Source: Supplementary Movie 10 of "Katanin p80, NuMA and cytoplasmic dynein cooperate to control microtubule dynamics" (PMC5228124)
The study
The authors ask what p80, the non-catalytic subunit of the microtubule-severing enzyme katanin, does in microtubule organisation, cell division and brain development. KATNB1 mutations cause severe microlissencephaly. They use in vitro assays, siRNA knockdown, mouse embryonic brains, and patient-derived human induced pluripotent stem cells (iPSCs) and brain organoids.

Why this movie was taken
It belongs to a set of live recordings of mitosis in control and patient iPSCs. This one is of a patient iPSC carrying the biallelic KATNB1 mutation c.1A>G, which gives a p80 lacking amino acids 1-56. Cells were treated with SiR-tubulin (microtubules) and then Hoechst 33342 (DNA) and imaged on an Olympus IX-83 microscope. Blue is DNA and red is microtubules; the colours are stated for the companion movies and assumed here. Single panel; no clock or scale bar is visible in the first and last frames, and frame interval and scale are not stated.

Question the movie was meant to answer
How do the microtubules and the DNA of a patient-derived cell behave over time during mitosis?

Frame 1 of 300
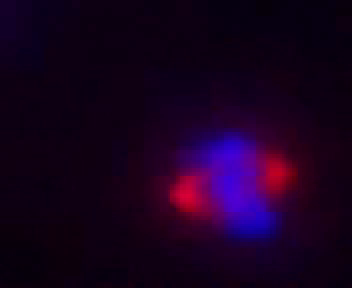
The patient iPSC is in mitosis with a bipolar spindle already built: SiR-tubulin concentrates at two opposite poles, and the Hoechst-stained chromosomes lie between them in a band roughly across the spindle axis. The cell is therefore in late prometaphase or metaphase, before sister chromatids separate. The band is broad and slightly bent, with a faint shoulder toward one pole, so some chromosomes may not be fully aligned, although a tilted plate at this coarse resolution could look similar.

In dividing cells generally, microtubules grow from centrosomes and near chromosomes. Dynein and NuMA gather their minus ends into poles and, at the cortex, pull on astral microtubules to position the spindle. Kinetochore attachments bring chromosomes to the equator, and the spindle checkpoint delays anaphase until they are attached. Katanin severs microtubules through its p60 subunit; p80 regulates and targets it, and probably links it to the dynein–NuMA machinery at poles.

This cell's p80 lacks residues 1-56, so the movie tests whether it can keep focused poles, hold the spindle steady and divide its DNA on schedule. Two compact poles show that this mutation does not prevent bipolarity here; the dim fibres between poles and DNA are too blurred to judge, and one frame cannot reveal a delay.

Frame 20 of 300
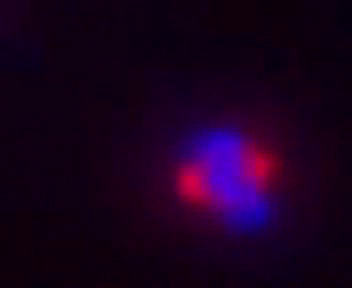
The spindle shortens while the cell stays in metaphase or late prometaphase. The two SiR-tubulin poles lie about a quarter closer together, each nearer the chromosomes, while the pole-to-pole axis keeps nearly the same in-plane angle. The Hoechst-stained DNA stays a single bent band of similar length and width with no split, so anaphase has not begun. The change arrives as one step, with stillness before and after, so it reflects a single new recorded image and its speed cannot be read.

Spindle length depends on the balance between outward forces, from sliding motors and cortical dynein pulling on astral microtubules, and inward forces, including kinetochore tension and dynein clustering minus ends. A shift in that balance could shorten the spindle. The spindle could also have tilted out of the focal plane, but a tilt of about 40 degrees would be needed, and a disc-shaped plate leaning that far should look clearly broader, which this one does not. Real shortening is therefore more likely. A link to the p80 truncation remains a guess, since one change between two images could be normal fluctuation.

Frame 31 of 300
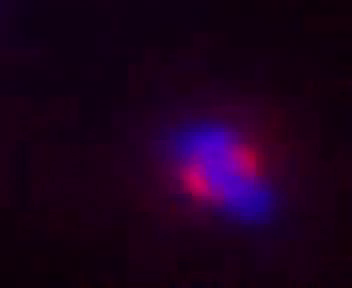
The spindle keeps shortening and also rotates within the image plane. Its SiR-tubulin poles lie about a quarter closer together than at frame 20, and the pole-to-pole axis has turned by roughly 10 degrees. The Hoechst-stained chromosome band has turned the same way, by a similar or slightly larger amount, so spindle and chromosomes are probably moving as one mechanically linked unit. The DNA remains a single band between the poles, so anaphase has not begun. The two steps are two new recorded images.

In other dividing cells, cortical dynein–NuMA pulls on astral microtubules to turn the spindle, and uneven pulling would produce such a torque. The whole cell could also be rolling, since its boundary is not visible. Tilting in depth is a poor explanation for the closing poles: it would need a lean of more than 50 degrees from the starting position, yet the chromosome band is no broader than in frame 1. The poles overlap the DNA more because they are moving in toward it. Excess inward pull, for example from dynein clustering minus ends, or weaker outward sliding would do this. Whether truncated p80 is responsible cannot be judged from this cell alone.

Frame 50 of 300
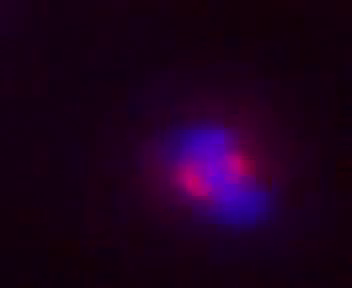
The spindle shortens further while its in-plane turning stops and perhaps swings back a few degrees. Its two SiR-tubulin poles come roughly 10–15% closer together over two new images, leaving them about half as far apart as in frame 1. The Hoechst-stained chromosomes still straddle the axis as a band, slightly weaker in the middle where the poles crowd in. The fuller masses lie along the plate rather than toward the poles, so this is not sister separation, and anaphase has not begun.

Real shortening is now the better explanation. Halving the pole spacing by tilting alone would need a lean of about 60 degrees, which would open a disc-shaped plate toward face-on, yet the band is only slightly broader than at the start. Total SiR-tubulin signal has fallen by only about a tenth and both poles remain compact, so wholesale microtubule loss is unlikely to be the cause. The balance has more probably shifted toward inward force, through stronger dynein-driven clustering or weaker sliding and cortical pulling. Truncated p80 might do this, but nothing here reports it.

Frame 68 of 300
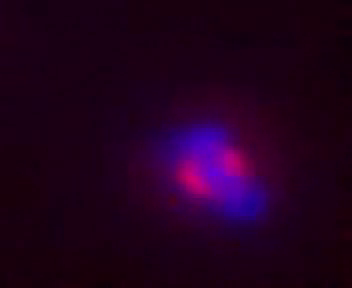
The shortened spindle changes little. The two SiR-tubulin poles keep nearly the same spacing and axis angle, perhaps a few per cent closer, and the Hoechst-stained chromosomes still form one narrow band straddling the axis. Its end lobes show only small changes in outline, too blurred to read as chromosome movement, and anaphase has not begun. Only one or two new images fall in this interval, so it is a brief slowing at most.

Both poles stay compact and bright, which argues against progressive microtubule loss or pole splaying. The plate is still nearly as narrow as in frame 1, so the spindle has not simply settled in a tilted position: it remains bipolar at about half its first length. The checkpoint may still be restraining anaphase, but without a time scale this cannot be called a delay. SiR-tubulin is also a taxane-based probe that can itself slow mitosis at high doses, so any hold need not come from truncated p80. A faint spot beside one pole is too weak to call an extra microtubule focus.

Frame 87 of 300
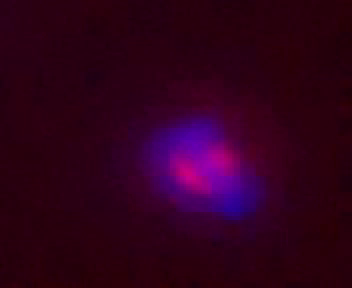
The spindle closes in further, and for the first time its chromosome plate broadens clearly. The two SiR-tubulin poles come roughly 20% closer over two new images, with little turn of their axis, while the Hoechst-stained chromosomes spread into a rounder mass about a fifth to a quarter wider. The DNA band turns by about 10 degrees even though the pole axis does not, the larger lobe widens around one pole, and faint DNA signal appears on that pole's outer side. The DNA has not split into two sets, so anaphase has not begun.

Poles closing in while DNA comes to surround them is what a plate would show as it leans toward face-on, and here the broadening is about as large as a lean would produce. Tilting has therefore probably been added to a spindle that was already about half its starting length. Cortical dynein torque or rolling of the whole cell could drive it. Chromosomes loosening from the plate could look similar, especially as the plate and pole axis no longer turn together, and further real shortening remains possible. The Hoechst signal is dimmer at its peak but similar in total, so the DNA has spread rather than left focus. Nothing here isolates an effect of truncated p80.

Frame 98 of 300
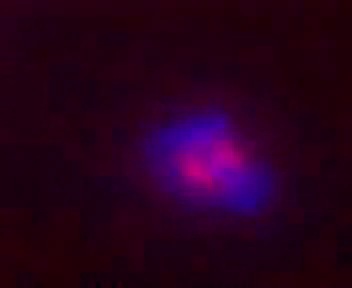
The spindle and chromosomes shift together by a small amount between images. The two SiR-tubulin poles keep about the same spacing and axis angle within the blur, so the shortening has slowed. The Hoechst-stained DNA moves in the same direction, which suggests the poles and chromosomes remain mechanically coupled. Cortical pulling could shift the spindle within the cell, but drift of the whole cell would look the same.

The smaller DNA lobe now reaches a little farther from the poles, while the larger lobe still lies beside them. This could be a slight turn of a tilted plate or chromosomes shifting within it. The lobes have not become two sets moving toward opposite poles, so anaphase has not begun.

The plate stays broad, as it would if the spindle were leaning in depth, but that lean came after most of the shortening and cannot explain it. No specific effect of truncated p80 can be separated here.

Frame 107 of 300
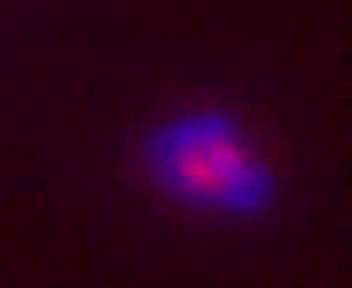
The spindle and chromosomes hold their compact arrangement, but this interval contains essentially one recorded image, so the stillness says little about the cell. The two SiR-tubulin poles keep about the same spacing and axis angle within the blur, and the Hoechst-stained DNA still lies beside and around them as one mass with a larger and a smaller lobe. Neither lobe moves toward a pole as a separating set, so anaphase has not begun.

The pole nearer the smaller lobe looks softer and blends more with the DNA signal, and the dark gap between the poles partly fills in. These changes come gradually within the same image, so they are compression settling rather than microtubules leaving that pole. They give no evidence for a pole-focusing defect from truncated p80. Both masses are still resolved, and the spindle is bipolar though short.

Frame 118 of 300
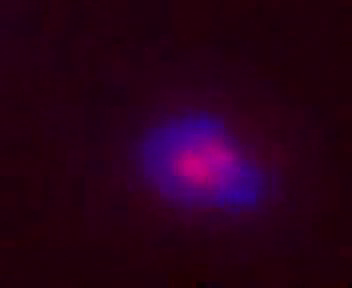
The two poles come closer to merging. The first new image shows little change beyond slightly closer SiR-tubulin poles and a clearer signal at the pole nearer the smaller DNA lobe. In the last one the spindle and chromosomes shift together toward the side of the larger lobe, and the two microtubule masses nearly fuse, with the pole beside the smaller lobe dimmer than its partner. The Hoechst-stained DNA spreads more evenly around the outer side of the brighter pole, so the poles now sit inside a broader, partial ring of chromosomes. No two DNA sets move apart, so anaphase has not begun.

A short spindle leaning further toward face-on would give this view, with one pole partly above the other. Poles drawn together by continued inward force would do so too, and because the plate broadens only slightly here, both may contribute. The shared shift could be whole-cell drift. The pole nearer the smaller lobe regained signal before dimming again, which favours overlap or focus over steady microtubule loss.

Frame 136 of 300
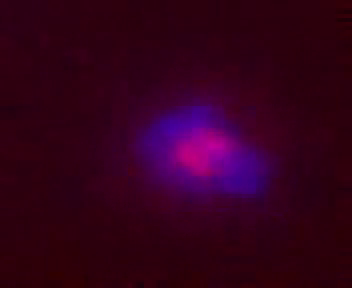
The spindle and its chromosomes shift together between images, moving slightly toward the outer end of the larger DNA lobe. The two SiR-tubulin poles stay close together on nearly the same axis, and two masses can just be told apart again, so they had not fused irreversibly. The renewed signal at the dimmer pole favours changes in focus or overlap over steady loss of its microtubules.

The Hoechst-stained DNA thins a little on the outer side of the brighter pole and gathers again into two lobes flanking the poles. The partial ring seen at frame 118 has therefore partly opened, as it might if the spindle rocked back slightly, although chromosomes moving within the plate could look similar. The lobes lie across the pole-to-pole axis rather than along it, so they are not separating sister sets and anaphase has not begun. Cortical dynein pulling could rock the spindle, but whole-cell movement could too, and neither points specifically to truncated p80.

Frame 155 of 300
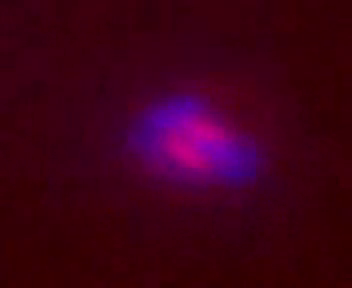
The spindle stays short and close-poled as it shifts with the chromosomes between images, and both SiR-tubulin masses now look broader. Each is drawn out along the chromosome plate instead of forming a compact spot, and the pole that had dimmed is nearly as bright as its partner. Hoechst-stained DNA runs between them from one lobe toward the other, still as a single body, so anaphase has not begun.

This view resembles two short half-spindles flanking a plate, as if the spindle had rocked slightly back toward side-on: the plate is a little narrower than before. Such rocking should also part the poles, yet their spacing stays at roughly a third of that in frame 1. That supports a truly short spindle over tilting as the whole explanation. Broader masses could mean microtubule minus ends less tightly gathered by dynein–NuMA, which truncated p80 might plausibly affect. Defocus would look similar, however, and the background rises in the same image, so the broadening does not establish a pole-focusing defect. The shared shift could be cortical pulling or whole-cell drift.

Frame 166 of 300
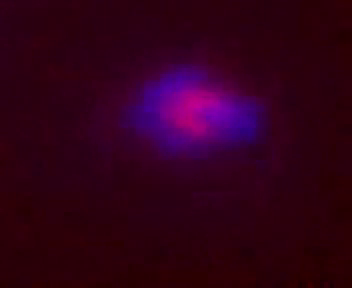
The spindle and chromosomes turn together again. In the first new image, the Hoechst-stained plate swings by roughly 10 degrees, the pole-to-pole axis turns the same way by a similar or larger amount, and the two SiR-tubulin masses move slightly closer. Their ends next to the larger DNA lobe then join, making one curved mass that opens toward the smaller lobe, with DNA signal spread around the outer side of one pole. The next image shifts the whole assembly without parting the DNA, so anaphase has not begun.

Poles that overlap while chromosomes partly encircle them suit a short spindle leaning again, so the more side-on view suggested at frame 155 was at most brief. The joined masses need not be fused poles, since overlap in projection would look the same, but poles this close could also be merging under inward force. Repeated turning could reflect uneven cortical dynein–NuMA pulling or weak anchoring, which truncated p80 might plausibly cause. A rolling or drifting cell would do the same.

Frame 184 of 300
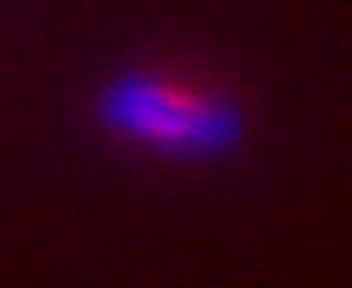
The spindle reorients to a side-on view in one new image and proves to be truly short. The chromosomes that partly encircled the microtubules now form a longer, slanted band, as narrow as the plate in frame 1, and the whole assembly shifts toward the larger DNA lobe. The curved SiR-tubulin mass resolves into two: one compact pole stands clear beside the chromosomes, while the other, weaker one overlaps the Hoechst signal on the opposite side. The joined appearance at frame 166 was therefore more likely overlap in projection than lasting fusion of the poles.

With the plate edge-on again, a spindle that had only been tilted should show its poles as far apart as at the start. Instead they lie only about a third of that distance apart. Real shortening, rather than tilt alone, therefore best explains the loss of pole spacing, with rocking added to it. In other cells an imbalance of inward over outward motor forces shortens spindles, and truncated p80 could plausibly contribute, but this view cannot name the cause. The DNA's thinner stretch lies along the plate, not between the poles, so anaphase has not begun.

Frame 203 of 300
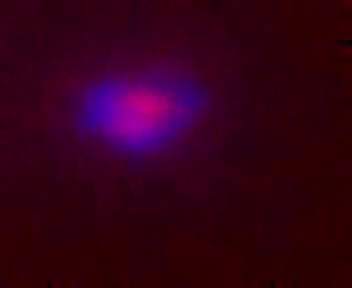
The short spindle loses its two resolved poles. In the first new image, the two SiR-tubulin masses seen at frame 184 run together into one broad central mass, and the Hoechst-stained band rounds up, with DNA flanking the mass at both ends and along one side. In the next, the assembly shifts toward the larger DNA lobe and the line joining the DNA lobes turns by roughly 10 degrees. The microtubules now lie inside a partial ring of chromosomes, and no separating DNA sets are seen.

Because the poles were already about a third of their first distance apart when the plate was edge-on, the last step to a single mass needs little: either the poles have closed completely, giving a monoaster, or the short spindle has leaned so that they overlap in depth. The plate broadens in the same step, so leaning certainly could contribute, and defocus could blur two close poles together. In human RPE-1 cells, inhibiting the outward-sliding motor Eg5 in metaphase collapses the poles into a monoaster (PMC9393730), which shows what unopposed inward force can do. Whether truncated p80 tips that balance here is a guess.

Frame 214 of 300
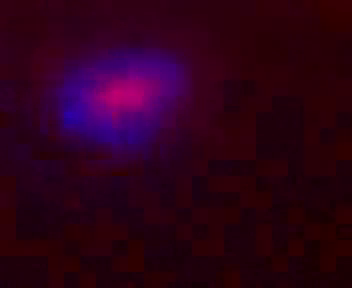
The microtubules draw into a single compact focus, and the chromosomes encircle them more completely than at frame 203. In the first new image the assembly shifts toward the larger DNA lobe, the SiR-tubulin mass becomes distinctly smaller, and Hoechst-stained DNA extends around most of it, leaving one thin side. The next image carries everything partway back, with the central mass somewhat elongated; image break-up makes that shape unreliable.

A ring around one microtubule focus is the expected look of a monoaster, in which chromosomes sit around a single pole. A very short bipolar spindle viewed along its axis would look the same, its two poles stacked in depth. Since the poles had already come close together in side view at frame 184, collapse to one focus is at least as likely as a turn toward end-on, and the two may occur together. The back-and-forth shifts could reflect uneven cortical dynein–NuMA pulling, perhaps altered by truncated p80, or movement of the whole cell. The DNA shows no separating sets, though separation in depth would be hidden in this view.

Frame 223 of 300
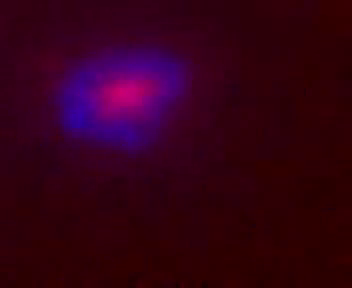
The arrangement holds within a single recorded image, with one SiR-tubulin mass sitting inside a ring of chromosomes. As the image break-up clears, the Hoechst-stained DNA proves continuous around most of the microtubules but thin on one side, so the ring is a horseshoe. The microtubule mass also looks broad and compact, so its elongation at frame 214 was probably at least partly an artefact.

In other dividing cells, chromosomes form an equatorial ring around the spindle, and chromokinesins push chromosomes outward from the poles (PMC5832872). That would explain DNA around a clear centre in a bipolar spindle seen end-on. Polar ejection around a single focus would also hold chromosomes in a ring, as in a monoaster. With no second pole in view this image cannot separate the two, nor tie either to truncated p80. The DNA forms one connected body and no separating sets are visible.

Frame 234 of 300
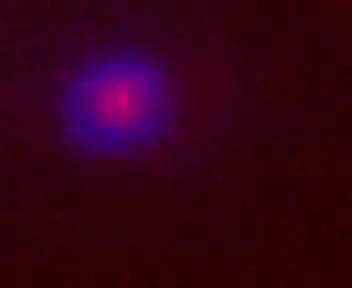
The chromosomes settle into a rounder ring around one microtubule focus. In the first new image, the elongated horseshoe of Hoechst-stained DNA becomes nearly circular and the SiR-tubulin mass grows rounder, sitting nearer the ring's thin side. The next carries the assembly partway back, leaving the focus more central and DNA more even around it; image break-up blurs the final shapes.

A tilted ring looks like an ellipse and rounds out as it turns face-on, so the chromosomes are probably now seen more squarely. The microtubules form one compact round focus in this view. That fits a monoaster, and also a short bipolar spindle whose poles lie one above the other, so the rounding shows how the ring is turned and not how many poles it has. Cortical dynein–NuMA pulling or a rolling cell could turn it, without implicating truncated p80.

No chromosome separation is visible, but in this view early anaphase would part the chromosomes in depth and could be hidden.

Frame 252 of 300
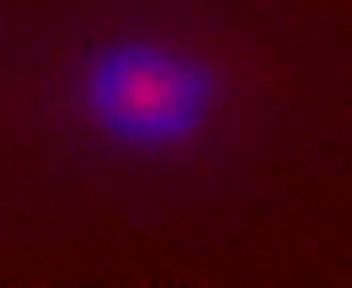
The spindle and chromosomes keep their ring arrangement and move together by roughly a quarter of the ring's width in one new image. The single SiR-tubulin mass stays inside the Hoechst-stained ring, so microtubules and chromosomes still travel as a coupled unit. The thicker DNA arcs have moved around the ring, and its outline is slightly more oval. A ring that leans in a new direction would redistribute its DNA this way, and so would a turn about its own axis or chromosomes shifting within it.

The microtubule mass remains one focus, with no second pole appearing as the ring changes its lean. That is what a monoaster would do. A very short bipolar spindle still seen nearly end-on would look the same for so small a lean, so it remains possible. The focus is slightly less peaked, but the background rises in the same image, so this does not show weaker pole focusing. Cortical dynein pulling or whole-cell drift could cause the shift, and neither points to truncated p80. No chromosome separation is visible, though separation in depth would be hidden.

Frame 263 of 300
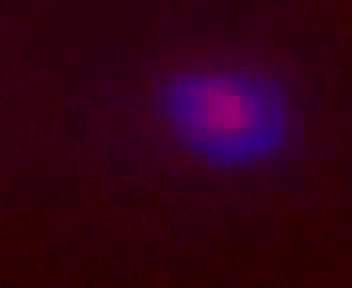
The spindle and its chromosomes travel together over two new images, first by roughly half the ring's width and then by a smaller amount in broadly the same direction. The single SiR-tubulin focus stays inside the Hoechst-stained ring throughout, so microtubules and DNA remain coupled. The combined move, more than two-thirds of the ring's width, is large for a spindle confined within a rounded mitotic cell. Drift of the whole cell or field is therefore probably the main cause, although cortical dynein pulling cannot be excluded without a visible cell edge.

In the first step the chromosomes also become uneven around the focus, with DNA thickest on one side of the ring and thinnest opposite. A slight lean would produce this, as would chromosomes shifting around the focus. SiR-tubulin dims along with the background, so this does not show microtubule loss.

No second pole appears, which fits a monoaster, although two close poles stacked in depth remain possible. No chromosome separation is visible, and nothing here isolates an effect of truncated p80.

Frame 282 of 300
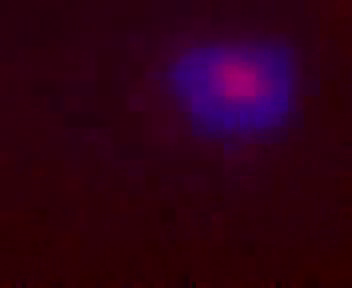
The spindle and chromosomes shift together and then largely reverse, while the microtubule focus changes its place within the chromosome ring. In the first new image the assembly moves roughly 35–40% of a ring's width, and the single SiR-tubulin focus lies nearer one edge, with Hoechst-stained DNA thickest on the opposite side. The next image brings most of that back, with some net movement, and the focus now lies toward a different side.

The reversal argues against the steady drift favoured at frame 263, although cell jostling or stage movement could still shift everything. Neither simple translation nor drift explains the focus moving relative to the DNA. A monoaster rocking so that its pole leans first one way and then another would, and so would a short bipolar spindle rocking near end-on, perhaps through fluctuating cortical dynein–NuMA pulling or a rolling cell.

The focus stays single even where it is most displaced from the ring's centre, when a second pole might have been expected to show on the opposite side. That leans modestly toward a monoaster. No chromosome separation is visible, and nothing ties the rocking to truncated p80.

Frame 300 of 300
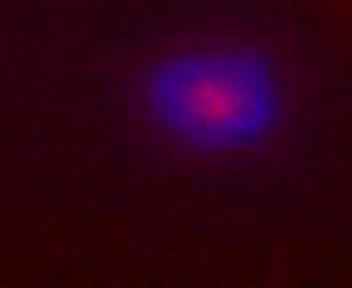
The spindle and chromosomes move together by roughly a fifth to a quarter of the ring's width in the last new image. The SiR-tubulin focus moves slightly farther than the Hoechst-stained DNA, so it ends more central, with chromosomes more even around it. This suits an assembly rocking back toward face-on, with whole-cell movement perhaps adding to the shift. The focus also becomes obliquely drawn out, with one end brighter. Two poles overlapping at different depths could look like this, but so could one loosely focused array.

The cell ends with one microtubule focus inside a ring of chromosomes, having begun with two widely spaced poles. Its poles closed to about half their distance while the plate still looked edge-on, and to about a third when it was edge-on again at frame 184, so the spindle truly shortened before the single focus appeared. Collapse toward a monoaster is therefore the best-supported reading, with reorientation added to it; a very short bipolar spindle seen end-on is not excluded. Excess inward dynein force or weak outward force could cause this. Anaphase could be hidden in depth, and without a time scale or control neither a mitotic delay nor an effect of truncated p80 can be established from this cell.

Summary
In a mitotic cell, microtubules focused into two poles hold the chromosomes at the equator, and spindle length reflects a balance between outward sliding and cortical pulling and inward clustering of minus ends. Dynein–NuMA is known from other work to focus poles and, at the cortex, to orient the spindle; katanin p80 probably acts with it. This patient iPSC begins in late prometaphase or metaphase, with two compact SiR-tubulin poles flanking a band of Hoechst-stained chromosomes (frame 1). The poles close to about half their first spacing by frame 50 while the plate stays nearly as narrow as at the start, so the spindle truly shortens. From frame 69 the plate also broadens, as it would if the spindle leaned, and the poles nearly merge (frame 118). At frame 184 the plate is edge-on again, yet the poles are only about a third of their first distance apart. From frame 203 a single microtubule mass, compact by frame 214, sits inside a ring of chromosomes, which shifts and leans until frame 300. Collapse toward a monoaster, with reorientation added, explains this best. No chromosome separation is seen. The file repeats about 31 recorded images, each for roughly ten frames, so apparent pauses and steps are playback; elapsed time is unknown.

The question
The movie largely answers this for one cell. An initially clear bipolar spindle shortens, its poles converge, and the microtubules end as one focus ringed by chromosomes, with no visible anaphase in any image. Tilting alone cannot account for the early shortening or for the side-on view at frame 184. The authors' legend likewise describes a spindle collapsing into a monoaster. What stays open is the last step: a very short bipolar spindle seen end-on would resemble a monoaster, and separation in depth could be hidden. A delay cannot be timed. The mutation's role cannot be assigned from one cell: another patient cell (Supplementary Movie 8) keeps its pole spacing within about 20% until it enters anaphase, and the control recording (Supplementary Movie 7) shows DNA only.

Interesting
1. Poles converge while the plate remains a narrow, intact band (frames 1–68, and again at frame 184). This points to inward force overcoming outward force rather than general microtubule loss, since total SiR-tubulin signal falls only about a tenth by frame 68. Confidence in real shortening is fairly high, assuming a disc-shaped plate. Three-dimensional imaging with centrosome markers would show whether the poles finally meet.

2. In the paper's gliding assays, full-length p80 stops dynein from moving microtubules, whereas p80 lacking residues 1-56 does not (Supplementary Movies 2 and 3). Loss of such a restraint could let dynein pull poles together too strongly. Confidence is low, because no dynein activity is reported in this cell and Eg5 inhibition also collapses metaphase spindles (PMC9393730). Partial dynein inhibition and wild-type p80 rescue would test it.

3. The microtubule focus moves relative to the ring, and the whole assembly partly reverses direction (frames 263–282), without a second pole appearing. This could be a rocking monoaster driven by fluctuating cortical pulling. Confidence is low to moderate, because the cell edge is invisible. A membrane marker and tracking of neighbouring cells would separate this from whole-cell movement.

